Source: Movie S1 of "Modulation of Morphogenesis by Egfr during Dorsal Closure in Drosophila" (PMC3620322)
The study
During dorsal closure the two lateral sheets of epidermis move up to seal a dorsal hole spanned by the amnioserosa, an extra-embryonic layer of large flat cells. The authors alter Egfr signalling in mutants, or in chosen tissues with Gal4 drivers, and examine closure.

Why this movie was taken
It characterises LE-Gal4, one of the drivers used in the other experiments. The embryo is living and has no Egfr manipulation; the label in the opening frame reads LE-GAL4 + UbiDEcadherin-GFP/+ ; UAS-GFP[nls]/+. Two GFP markers share one greyscale channel: DEcadherin-GFP, expressed ubiquitously, outlines cells, while GFP with a nuclear localisation signal marks nuclei of cells in which LE-Gal4 has been active. Single panel, whole embryo, 60 frames. Live imaging in this study used time-lapse confocal microscopy with a 20X objective and hanging-drop mounting. Frame interval and scale are not stated for this movie.

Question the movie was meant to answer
When, and in which cells, is the LE-Gal4 driver active during dorsal closure?

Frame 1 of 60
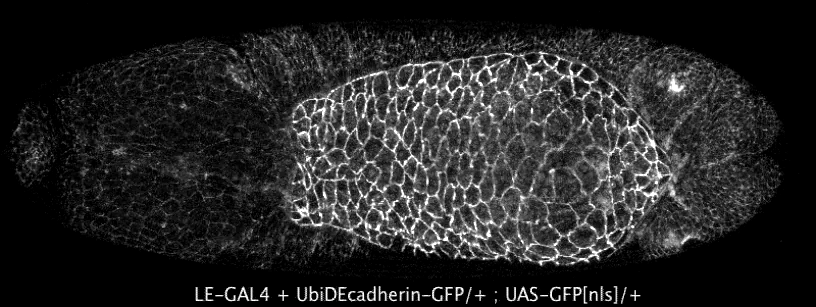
The embryo has opened the stage for dorsal closure but has not yet begun visible sealing: the amnioserosa still fills a wide dorsal gap, broad toward the tail, between the two flanks of epidermis. DEcadherin-GFP marks the adherens junctions that join cells into sheets and transmit tension between them. It outlines large amnioserosa cells, many of them elongated across the embryo, and much smaller, tightly packed epidermal cells. The tail already lies behind the gap, which is blunt at the head end and tapers at the tail end, so germ-band retraction is probably complete or nearly so. No seam has formed at either end. Paired DEcadherin-rich spots, probably the posterior spiracles, still sit far apart on the two sides of the tail.

From other work, closure combines pulsed apical contraction of amnioserosa cells, an actomyosin cable in the leading-edge epidermal cells, and zippering where the opposing flanks meet at the canthi. The leading-edge row also runs JNK signalling and expresses Dpp, so it both pulls and instructs its neighbours.

The genotype asks where LE-Gal4 acts: cells that activate it make nuclear GFP. No convincing labelled nuclei stand out yet in either the epidermal margin or the amnioserosa, whose interiors show only diffuse haze. The driver may be inactive, or Gal4 may already be present while GFP is still being made, folded and imported. Nuclear signal will therefore lag behind the driver's true onset.

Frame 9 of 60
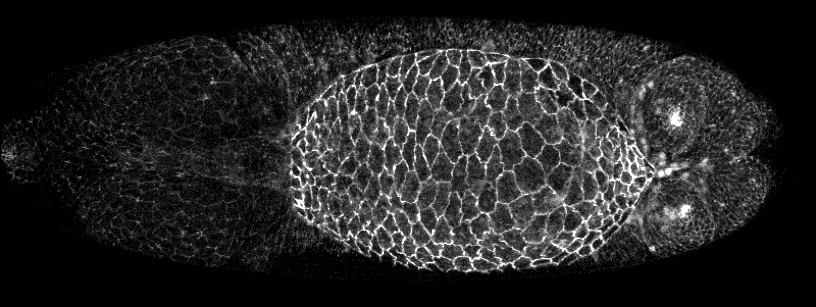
The opening is being reshaped into a symmetrical eye, but its flanks are not yet closing. The amnioserosa is no narrower across its middle, while its broadest part has shifted forward and the posterior canthus has moved slightly headward. The small amnioserosa cells there become crowded, suggesting local apical contraction. Central cells look rounder and less stretched across the embryo, so tension there is probably more even.

In the posterior amnioserosa, a small cell shrinks its apex to a point between frames 5 and 7, and its neighbours' junctions converge there as a rosette. In other work about 10% of amnioserosa cells leave the sheet basally before closure ends, many through such rosettes (PMC12402285), so this is probably a delaminating cell. A second bright convergence appears briefly nearby.

The tail epidermis is already drawing together dorsally. Its paired DEcadherin-rich spots, probably the invaginating posterior spiracles, both move toward the midline, and their separation falls by about 40%. Rolling would carry both the same way.

LE-Gal4 reporter has probably appeared first just behind the posterior canthus: compact round nuclei brighten there from about frame 3, joined by a blurred midline streak and a faint arc around one spiracle. An embryo with DEcadherin-GFP alone shows no such bodies, so the streak is probably labelled cells rather than a zippered seam. The flanks still lack a row of labelled nuclei.

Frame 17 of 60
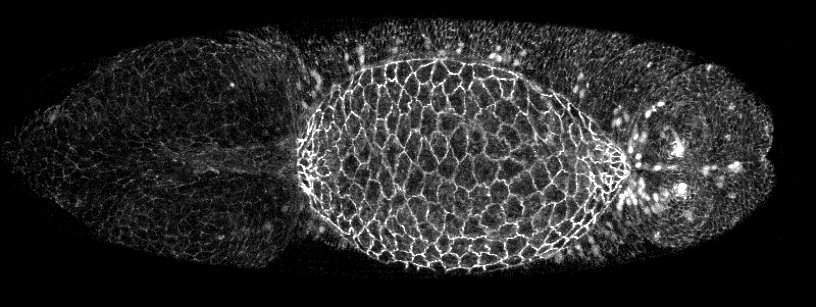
LE-Gal4 activity is now visible as nuclear GFP in the dorsal epidermis. The first labelled nuclei, around the posterior canthus, are joined from about frame 13 by scattered clusters along the better-seen flank, mostly close to the leading edge. The amnioserosa shows no comparable nuclei, pointing to an epidermal driver. The patchy row probably reflects cells crossing the detection threshold at different times or uneven driver activity; the opposite flank curves out of view, so its sparse signal is not informative. Because GFP must accumulate and mature, Gal4 expression began earlier.

The faint arc behind the canthus at frame 9 has resolved into separate nuclei, and the midline streak into a row of spots, as expected if both were labelled cells filling with reporter.

Closure is starting: the opening is slightly narrower, and the posterior canthus tapers and moves headward as crowded amnioserosa cells there pack tighter, consistent with apical contraction and possibly zippering. The paired spiracle spots more than halve their separation again, so the tail epidermis is converging dorsally too. The small apex that closed at the centre of the rosette has not reopened, and its neighbours have rearranged over the site, which supports delamination, although the cell cannot be followed below the surface.

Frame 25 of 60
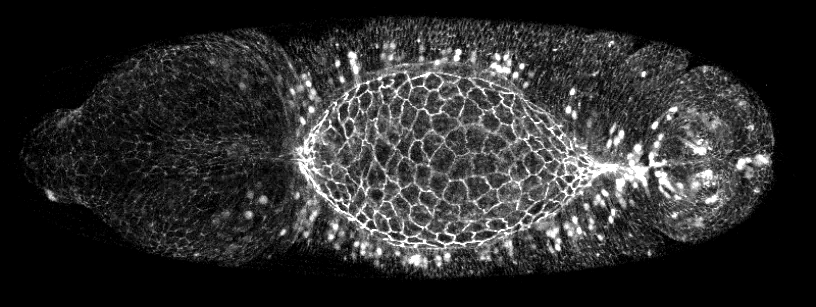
Dorsal closure is now clearly under way, with zippering at the posterior end. There the flanks converge into a short, dense midline seam, first a tapered point and then a lengthening line, while the canthus travels headward. The opening has lost roughly a fifth of its width, and its anterior end has sharpened without advancing much. Both margins move inward, so rolling alone cannot explain the narrowing. Amnioserosa contraction and leading-edge cable tension probably drive this, though neither myosin nor actin is labelled. Small amnioserosa cells beside the seam appear squeezed together, but their fate cannot be resolved.

LE-Gal4 reporter is brighter and now marks nuclei along both flanks and near the anterior canthus. The labelled band remains patchy and in places more than one cell deep, so it is not a strict single row. As the flanks meet, their labelled nuclei cluster beside the seam. Amnioserosa nuclei remain unlabelled, strengthening the case for an epidermal driver. A few larger, dimmer round signals in the head suggest activity elsewhere, in cells I cannot identify.

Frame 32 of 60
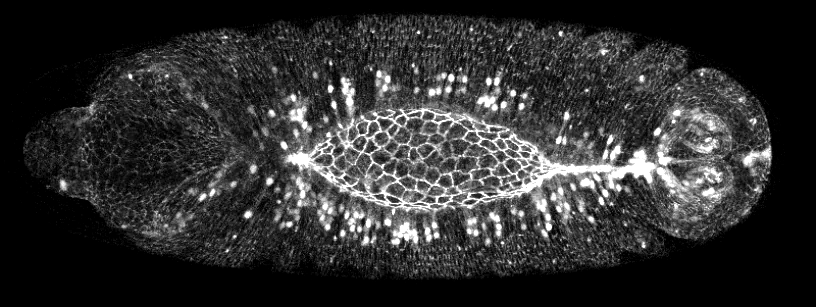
Closure has sped up: the amnioserosa has lost over two-fifths of its width but only about a sixth of its length, so the flanks are converging along their whole margins while zippering works mainly from behind. The posterior canthus moves steadily headward and leaves a long DEcadherin-rich seam; the anterior canthus hardly advances. Amnioserosa cells shrink apically throughout, and those at the margins flatten along the edge. Their junctions look brighter, probably because cadherin is concentrated into less membrane.

LE-Gal4 reporter marks more nuclei, in short columns running away from the margin. The clusters persist as the flank moves, so patchiness belongs to particular cells. On the better-seen flank the margin outruns these nuclei, suggesting dorsoventral stretching of epidermal cells, though row identity is uncertain. Amnioserosa nuclei remain unlabelled.

Ahead of the anterior canthus, trunk epidermis with labelled nuclei extends over the back of the head as the old boundary shifts forward, possibly early head involution.

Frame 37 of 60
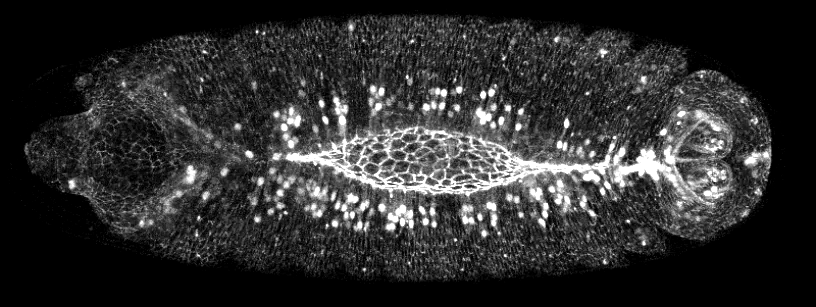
Closure has become two-ended. The anterior canthus, which hardly advanced before, now moves tailward about as far as the posterior one moves headward, and a DEcadherin-rich seam lengthens behind each. The amnioserosa loses roughly a third of its remaining width and about a quarter of its length, fairly steadily, so flank convergence still outpaces shortening. Its cells shrink and many become longer along the body than across it, as expected if the sheet narrows faster than it shortens. Those along the edges are pressed into thin, stacked profiles, and some may be starting to tuck beneath the epidermis, which this surface view cannot confirm.

LE-Gal4-labelled clusters ride inward with both flanks and remain recognisable. The pattern is largely established, with little new recruitment and still no labelled amnioserosa nuclei. The nuclei sit a short distance behind the margin, probably because leading-edge cells are elongated, or because some labelled cells lie in later rows.

The V-shaped trunk boundary advances over the head, whose exposed surface shrinks, strengthening the case for head involution.

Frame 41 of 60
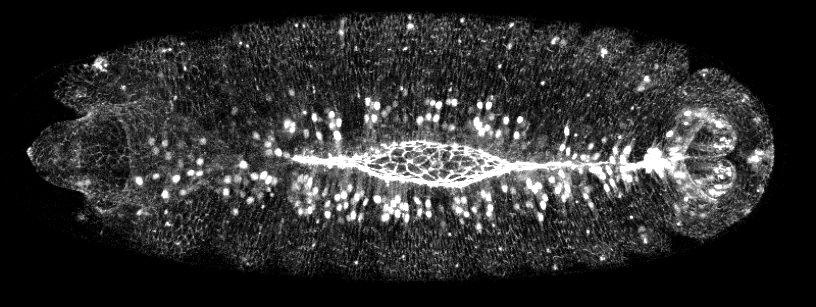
The amnioserosa keeps closing from its sides and both ends, losing about 30% of its width and 20% of its length. Fewer cells lie across it, and those at its margins remain pressed into thin, stacked profiles, so contraction is probably combined with cells leaving the surface at the edges and canthi.

LE-Gal4-labelled nuclei now keep pace with each margin, holding a nearly constant distance from it. The marginal epidermis is therefore moving largely as a sheet, with most stretch probably taken up farther down the flank. The amnioserosa remains unlabelled.

Behind the posterior canthus, the thick DEcadherin seam thins into a fine line between labelled nuclei. This suggests excess junctional membrane is being remodelled or crowded cells are sinking below; the anterior seam is still thick.

At the head, trunk epidermis advances, and its V-shaped notch fills with labelled nuclei, many dim, while exposed head surface shrinks. This strengthens the case for head involution; the nuclei probably moved or rose into view, though new reporter accumulation may contribute.

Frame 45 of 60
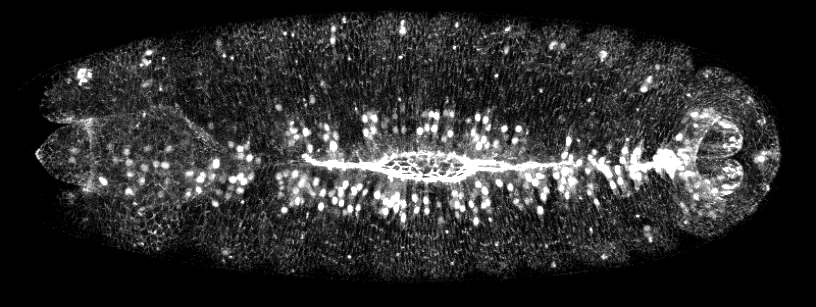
Zippering now contributes about as much as flank convergence: the amnioserosa loses about a third of its width and slightly more of its length, where earlier narrowing clearly outpaced shortening. The posterior canthus advances farther than the anterior one. Remaining amnioserosa cells are few, with small, crowded apices, probably from continued contraction and loss from the surface, though no single extrusion is resolved.

The anterior seam is now being remodelled too. Its thick front end retreats tailward while fine DEcadherin lines remain ahead of it, as happened earlier behind the posterior canthus.

The dorsal epidermis is probably being stretched along the body in both directions. Labelled nuclei ahead of the anterior seam travel steadily headward, while those beside it move little lengthwise, opening a gap between them. Labelled nuclei behind the posterior canthus shift tailward, though less far, and the tail tip moves back with them, so a slight tilt of the embryo may contribute there. At the front, trunk epidermis advances over the shrinking exposed head. This supports head involution and movement of already labelled cells, though head nuclei also brighten. Flank clusters still follow the margins inward, and the amnioserosa remains unlabelled.

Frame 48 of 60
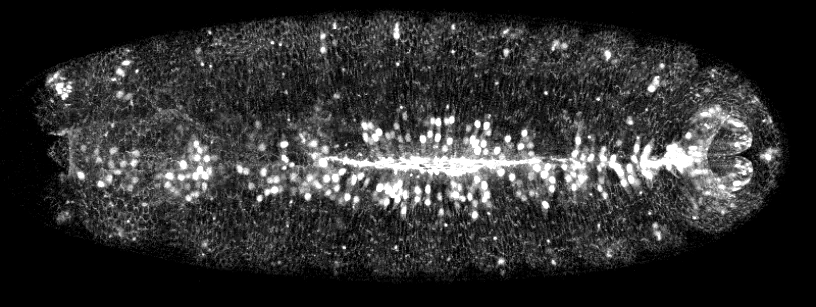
Dorsal closure is almost complete. The amnioserosa collapses sideways into a narrow, DEcadherin-dense strip whose cells can barely be resolved, and its width falls much faster than its length. Flank convergence therefore dominates the finish, revising the near-equal balance with zippering at frame 45. Final fusion along the whole strip is not yet certain.

Ahead of the opening, the thick seam's front retreats tailward while labelled epidermal nuclei beside it move headward, leaving a fine junctional line. This opposite motion favours the thick material being amnioserosa remnants probably sinking beneath the joined epidermis, rather than excess epidermal junction.

The nuclei that had barely moved lengthwise now travel headward too, while those beside the strip stay in place and those behind it keep shifting tailward. The dorsal epidermis is therefore probably stretching along the body over a longer region, although the tail as a whole also shifts back slightly. The exposed head tip withdraws as trunk epidermis advances, as expected from head involution.

LE-Gal4 reporter still marks epidermal bands flanking the midline, with no recognisable amnioserosa nuclei, although the crowded strip could now hide them.

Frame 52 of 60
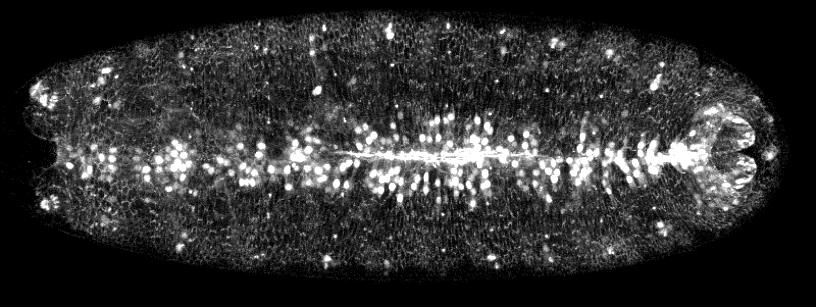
The two epidermal sheets are now meeting along almost the whole dorsal midline, and the last amnioserosa is leaving the surface. Its DEcadherin-dense strip, thick at frame 48, thins steadily from both ends and breaks into a few fine lines running along the body, densest in the middle. This fits remnants sinking beneath the epidermis while the opposing leading-edge cells replace them with their own junctions, but the lines cannot yet be assigned to either tissue, so complete fusion remains unproven.

LE-Gal4-labelled nuclei draw closer to the midline from both flanks. No labelled amnioserosa nuclei emerge as the strip thins, again supporting an epidermal driver.

Trunk epidermis keeps advancing headward, leaving little exposed head in the notch between its lobes, as expected in late head involution. The front cluster of labelled nuclei and those just behind now travel together, so that gap stops widening; stretching has probably shifted farther back. The lower head cluster's brightening may partly reflect a slight roll.

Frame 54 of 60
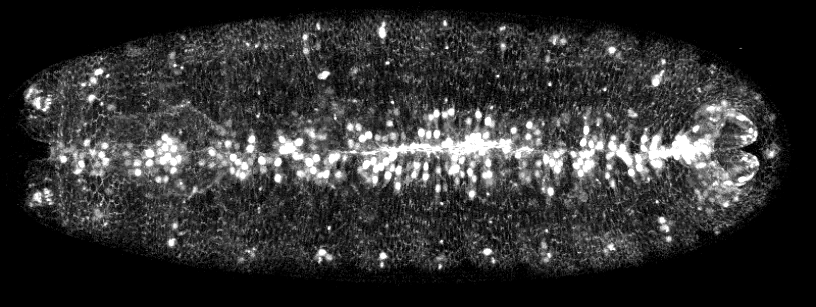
The epidermal flanks are still squeezing together over the last amnioserosa. Labelled nuclei on opposite sides of the midline move roughly a tenth closer to each other, and this holds after allowing for a slight roll that carries both flanks the same way. The DEcadherin-dense strip barely shortens. It stays thickest in the middle, where approaching nuclei now overlap it, so fusion there probably remains incomplete.

Dorsal trunk epidermis keeps sliding headward. Labelled nuclei in the front third move together, those beside the strip hardly move and the tail stays still, which supports lengthwise stretching just ahead of the last closure site. Paired faint DEcadherin arcs beside the front clusters become clearer, perhaps internalised head epithelium such as the dorsal pouch.

The LE-Gal4 pattern is unchanged. One bright body on the flank moves independently and changes shape, so it is probably not an epidermal nucleus; a macrophage carrying fluorescent debris is possible.

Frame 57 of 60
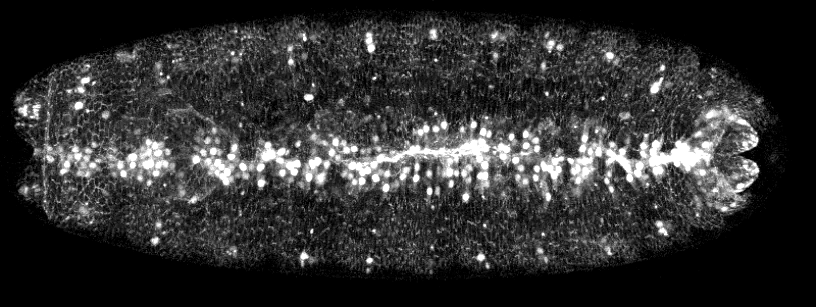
The dorsal epidermis is closing over the last amnioserosa remnant while the trunk is pulled headward. The DEcadherin-dense strip thins and shortens from both ends, where LE-Gal4-labelled nuclei from both flanks now sit side by side across the midline. Nuclei flanking what remains still converge after allowing for slight roll, so closure probably finishes last in mid-trunk.

Nuclei beside the strip, which hardly moved before, now travel headward. Flank clusters do too, progressively less toward the stationary tail, so lengthwise stretching involves lateral as well as dorsal epidermis and reaches farther back. The paired sensory-organ-like structures on the head draw together and partly leave view, consistent with continuing head involution.

Labelled nuclei slide past the paired arcs, which stay nearly still. The arcs therefore lie at another depth, strengthening the case for internalised head epithelium. The bright flank body again changes shape and moves toward the midline faster than its neighbours, supporting a migrating macrophage. LE-Gal4's epidermal pattern is unchanged.

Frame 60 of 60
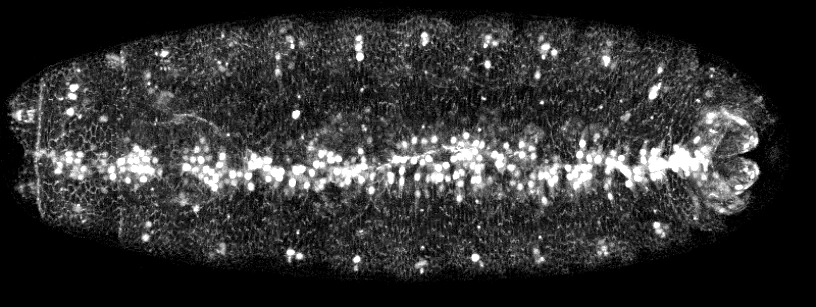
The epidermis has nearly finished sealing over the amnioserosa. The last DEcadherin-dense strip in mid-trunk fades to a thin, broken line, while LE-Gal4-labelled nuclei on its two sides draw closer and now crowd the midline. The remnant has therefore probably sunk below the surface and been replaced by epidermal junctions, but fine traces remain, so complete fusion is still unproven.

Head involution continues: the trunk epidermis and its front fold keep advancing, carrying labelled front nuclei headward while the tail stays still. The paired arcs do not follow the nuclei, shifting mostly sideways with a slight roll, which again suggests deeper head epithelium. The bright flank body still outpaces its neighbours toward the midline.

Across the movie, LE-Gal4 reporter appears first behind the posterior canthus, before the opening narrows, then along the flanks as closure starts, and persists in patchy dorsal epidermal bands, in places several cells deep. It never convincingly marks amnioserosa, although crowding could hide late nuclei. Gal4 must act before GFP becomes visible, so its exact onset remains unknown.

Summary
Dorsal closure joins two epidermal sheets over a shrinking amnioserosa. From other work, amnioserosa contraction, a leading-edge actomyosin cable and zippering share the task; this movie shows shape and movement, not force. No frame interval is given, so times are frame numbers.

At frame 1 the amnioserosa fills a wide dorsal gap. By frame 9 the gap is becoming eye-shaped, a rosette suggests that one amnioserosa cell is delaminating, and the spiracle spots in the tail draw together; by 17 the gap starts narrowing. Posterior zippering is clear by 25. The anterior canthus joins in between 32 and 37, while amnioserosa apices shrink and marginal cells flatten. Flank convergence mostly outpaces shortening. By 48 the amnioserosa is a dense strip, which thins from 52 to a broken line by 60. Its remnants probably sink beneath the epidermis, but complete fusion is unproven.

Meanwhile trunk epidermis advances over the head, consistent with head involution, and labelled nuclei are carried headward. LE-Gal4 nuclei appear behind the posterior canthus before 9 and along the flanks by 17, increase through 32 and crowd the midline at the end.

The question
The movie answers partly: well for the main tissue, less well for timing and exact cells. Reporter is absent or unconvincing at frame 1. Compact nuclei brighten just behind the posterior canthus from about 3, where a DEcadherin-GFP-only embryo (Movie S6) shows none, so reporter probably precedes narrowing there. Flank nuclei emerge from about 13 and are clear at 17, as closure begins. Reporter brightens by 25 and persists to 60. Gal4 acts earlier than visible GFP, and stable GFP can outlast it, so neither onset nor continued activity is fixed.

Labelled nuclei lie in dorsal epidermis near the leading edge, in patchy bands sometimes several cells deep (25, 41). Amnioserosa nuclei look unlabelled while its cells are resolvable, through about 45. The paired tail spots and the bright lateral head clusters also occur in Movie S6, so they need no Gal4. Nuclei ahead of the anterior canthus and clusters far down the flanks do not, so strict leading-edge specificity is not shown.

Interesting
Bright clusters repeat at roughly segmental spacing along both flanks by frames 52 and 60, far from the midline. At a comparable stage Movie S6 has only much smaller scattered flank spots, so the large bodies are probably nuclei of LE-Gal4-positive cells outside the leading edge, perhaps sensory or tracheal. The repetition is clear; cell identity is uncertain, and one embryo is a weak control. Imaging a red nuclear reporter with neuronal and tracheal markers would decide.

Dorsal epidermis appears to stretch lengthwise as head involution proceeds. From 41 to 48 front nuclei move headward, mid-trunk stays put and the tail shifts slightly back, partly perhaps by tilting. From 52 to 60 the tail is nearly still and the headward-moving region extends backward. Head involution may pull on the freshly closed seam. I am fairly confident of the stretch, less of its cause. Laser cuts between head and trunk, or mutants blocking head involution, would test it.

Labelling is patchy, and clusters persist as flanks move (25–41). This could reflect segmental identity or uneven driver activity. I am confident of the patchiness, not its cause. Co-imaging Engrailed and Gal4 transcripts across embryos would distinguish these.

